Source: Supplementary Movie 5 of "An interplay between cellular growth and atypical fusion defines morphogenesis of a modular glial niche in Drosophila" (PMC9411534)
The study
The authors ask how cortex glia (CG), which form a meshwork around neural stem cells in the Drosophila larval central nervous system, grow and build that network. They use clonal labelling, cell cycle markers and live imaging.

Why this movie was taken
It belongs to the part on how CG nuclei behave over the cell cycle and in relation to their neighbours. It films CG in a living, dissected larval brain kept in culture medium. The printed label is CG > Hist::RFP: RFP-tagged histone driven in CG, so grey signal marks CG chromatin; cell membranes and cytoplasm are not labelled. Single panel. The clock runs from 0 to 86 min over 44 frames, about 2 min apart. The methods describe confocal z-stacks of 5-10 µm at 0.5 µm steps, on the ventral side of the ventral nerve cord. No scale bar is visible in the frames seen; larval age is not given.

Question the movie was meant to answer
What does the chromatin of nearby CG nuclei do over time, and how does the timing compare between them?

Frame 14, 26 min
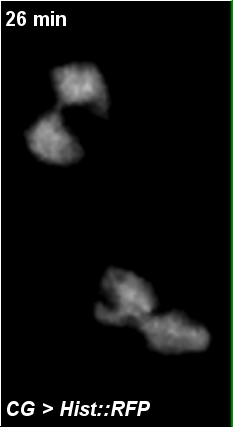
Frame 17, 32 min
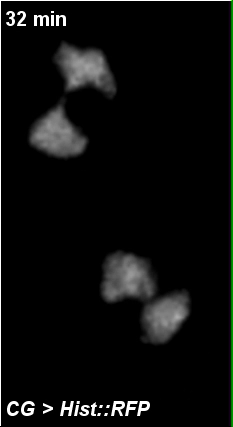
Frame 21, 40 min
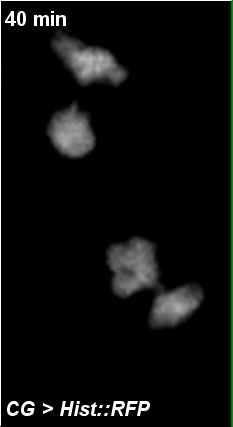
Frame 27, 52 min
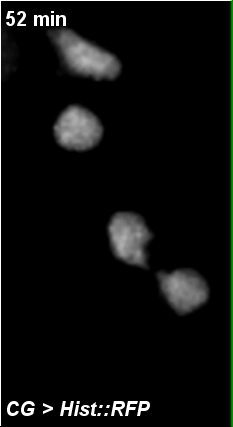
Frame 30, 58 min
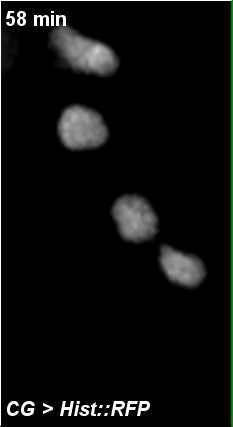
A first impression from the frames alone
A chromatin bridge persists from anaphase into an interphase-like state. Seen: a link joins the lower sets at 26 min, thins, and is still distinct at 56 and 62 min, when both daughters are compact and speckled. A pointed tip or nub faces the sister to 86 min. The upper pair's thread breaks at 34-36 min. Established: bridges arise from unresolved catenation, under-replicated DNA or dicentric chromosomes, and can block or delay cytokinesis. Inference: if CG replicate extra genome copies before dividing, bridges may be a regular cost of that cycle, and a trapped bridge may help keep sister nuclei in one cytoplasm. Phototoxicity or culture stress is a serious alternative, though both nuclei show a bridge and only one keeps it.

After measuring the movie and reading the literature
Dividing fly glia nuclei linked by chromatin thread
In one of five filmed glial divisions in cultured fly larval brains, a thin histone-marked thread could still be seen between the daughter nuclei about 36 minutes after two lobes first appeared, though it was clear in only some frames; a neighbouring pair's thread had gone within about 10 minutes.

What the movie cannot test comes first. It has one histone label, so it cannot show DNA, ploidy, envelope, membrane or abscission, and no unimaged brain is available to rule out light or culture stress.

What is seen: two cortex glia (CG) nuclei divide side by side and both leave a histone-marked thread between their daughters. Across the paper's filmed CG divisions opened here, that is 2 of 5, both in this field, and only 1 of 5 lasts. The upper thread falls from 40 grey levels at 26 min to 5 at 34 min and is gone at 36 min. In the lower pair the link exceeds the blur of the nuclear edges at 40, 42 and 44 min; earlier its gap is too narrow for that test. Later it is intermittent. At 50 and 62 min it crosses an 18-pixel gap without falling below 7 and 9 levels, where empty background is about 1. At 56 min a line is visible but does not beat the local background. In the other 9 of 12 frames from 46 to 68 min no continuous link is found. The display is clipped to black, so those zeros do not prove breakage, but they weaken the claim. From 70 min the sisters approach and edge blur contributes; persistence to 86 min is possible, not established.

The best reading, about 70%, is a real chromatin bridge surviving to 62 min after a slow, poorly resolved division. Here the condensed brightness fell before the sets parted. In Movie 3 two clear sets formed in about 6 min, and in Movie 2 the gap was empty before the nuclei recombined. Movie 4 shows no evident thread by eye. Two affected neighbours suggest a shared cause, such as cell-cycle state, cytoplasm or stress.

Extra genome copies are a plausible but untested cause: the authors find endoreplication mostly precedes mitosis in CG, and reduplicated fly chromosomes often bridge. That a bridge holds sisters in one cytoplasm is also untested; the paper explains this by retained midbodies, and 1 of 5 argues against a regular role.

Fig. 4a prints this movie and shows links at 28 min without comment; I found no discussion of chromatin bridges. The nearest paper opened mentions anaphase bridges in another polyploid glia of the larval nervous system, and persistence into early G1 is established in mammalian cells. What is left as new is one timed example in cortex glia. Scoring bridges in fixed, unimaged brains with DNA dye, lamin, anillin and ploidy probes would decide the matter.

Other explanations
1. Culture or light stress perturbing both divisions (about 35% as cause; compatible with a real bridge). FOR: explant imaged every 2-3 min; both pairs in one field affected, none in three other movies. AGAINST: Movies 2-4, also live explants, part without an evident bridge. Light doses unknown; untested.
2. Separate tips after 46 min that reapproach, with no continuous link (about 20%). FOR: 9 of 12 frames at 46-68 min have a minimum of 0-2; sisters also reapproach in Movies 2 and 4. AGAINST: continuous line at 50 and 62 min; clipping and focus can hide a thread.
3. Blurred edges overlapping (under 5% for 50 and 62 min; not excluded for the lower pair at 26-38 min, nor at 80 and 84 min).
4. Tube of nucleoplasm or envelope with free histone (about 10%); untested.
5. Video compression or focus making the flicker; untested. It could hide a continuous thread, and less easily draw one.
6. Contact made by nuclei recombining: Movie 2 has an empty gap first, unlike here; under 5% for 40-62 min, but it may add to the 70-86 min link.

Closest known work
Nearest: PMC5818001 (opened, passages). Subperineurial glia of the larval fly nervous system undergo endomitosis; anaphase bridges are mentioned in the passage on nuclei under 2C after Su(H) RNAi, with difficulty separating polytene chromosomes offered as one cause. Same: anaphase bridges in a polyploid, multinucleating fly glia. Left as new: one timed example in cortex glia with no knockdown, with a thread visible to 62 min.
PMC4898934 (opened, passages): 80% of induced tetraploid diplochromosome divisions in fly cells show lagging chromosomes, DNA bridges or both; wild-type papillar example without a bridge. Same: possible cause. Differs: not glia.
PMC4718638 (opened, passages): many chromosome bridges in mammalian cells persist into early G1; cites delayed abscission and binucleation. Same: persistence. Differs: cell type.
PMC10635556 (opened): later study of cortex glia; no relevant passage found.
PMC3343085, PMC8160109 (abstracts only): bridges can lead to cytokinesis failure and polyploidy.

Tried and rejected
Raw connectedness was contaminated by captions and by a nucleus entering at top left; both were masked. The blur test fails or is weak for the lower pair at 26-38 min and at 80 and 84 min. The background test fails at 56 min and finds no continuous link in 9 of 12 frames at 46-68 min. I had first counted 56 min as clear; it is now only visible by eye. Automatic splitting failed in the last 10 frames of Movie 2 and in metaphase frames of Movie 3. Movie 4 was judged only by eye. Total signal was not used as DNA content because depth and display are unknown.

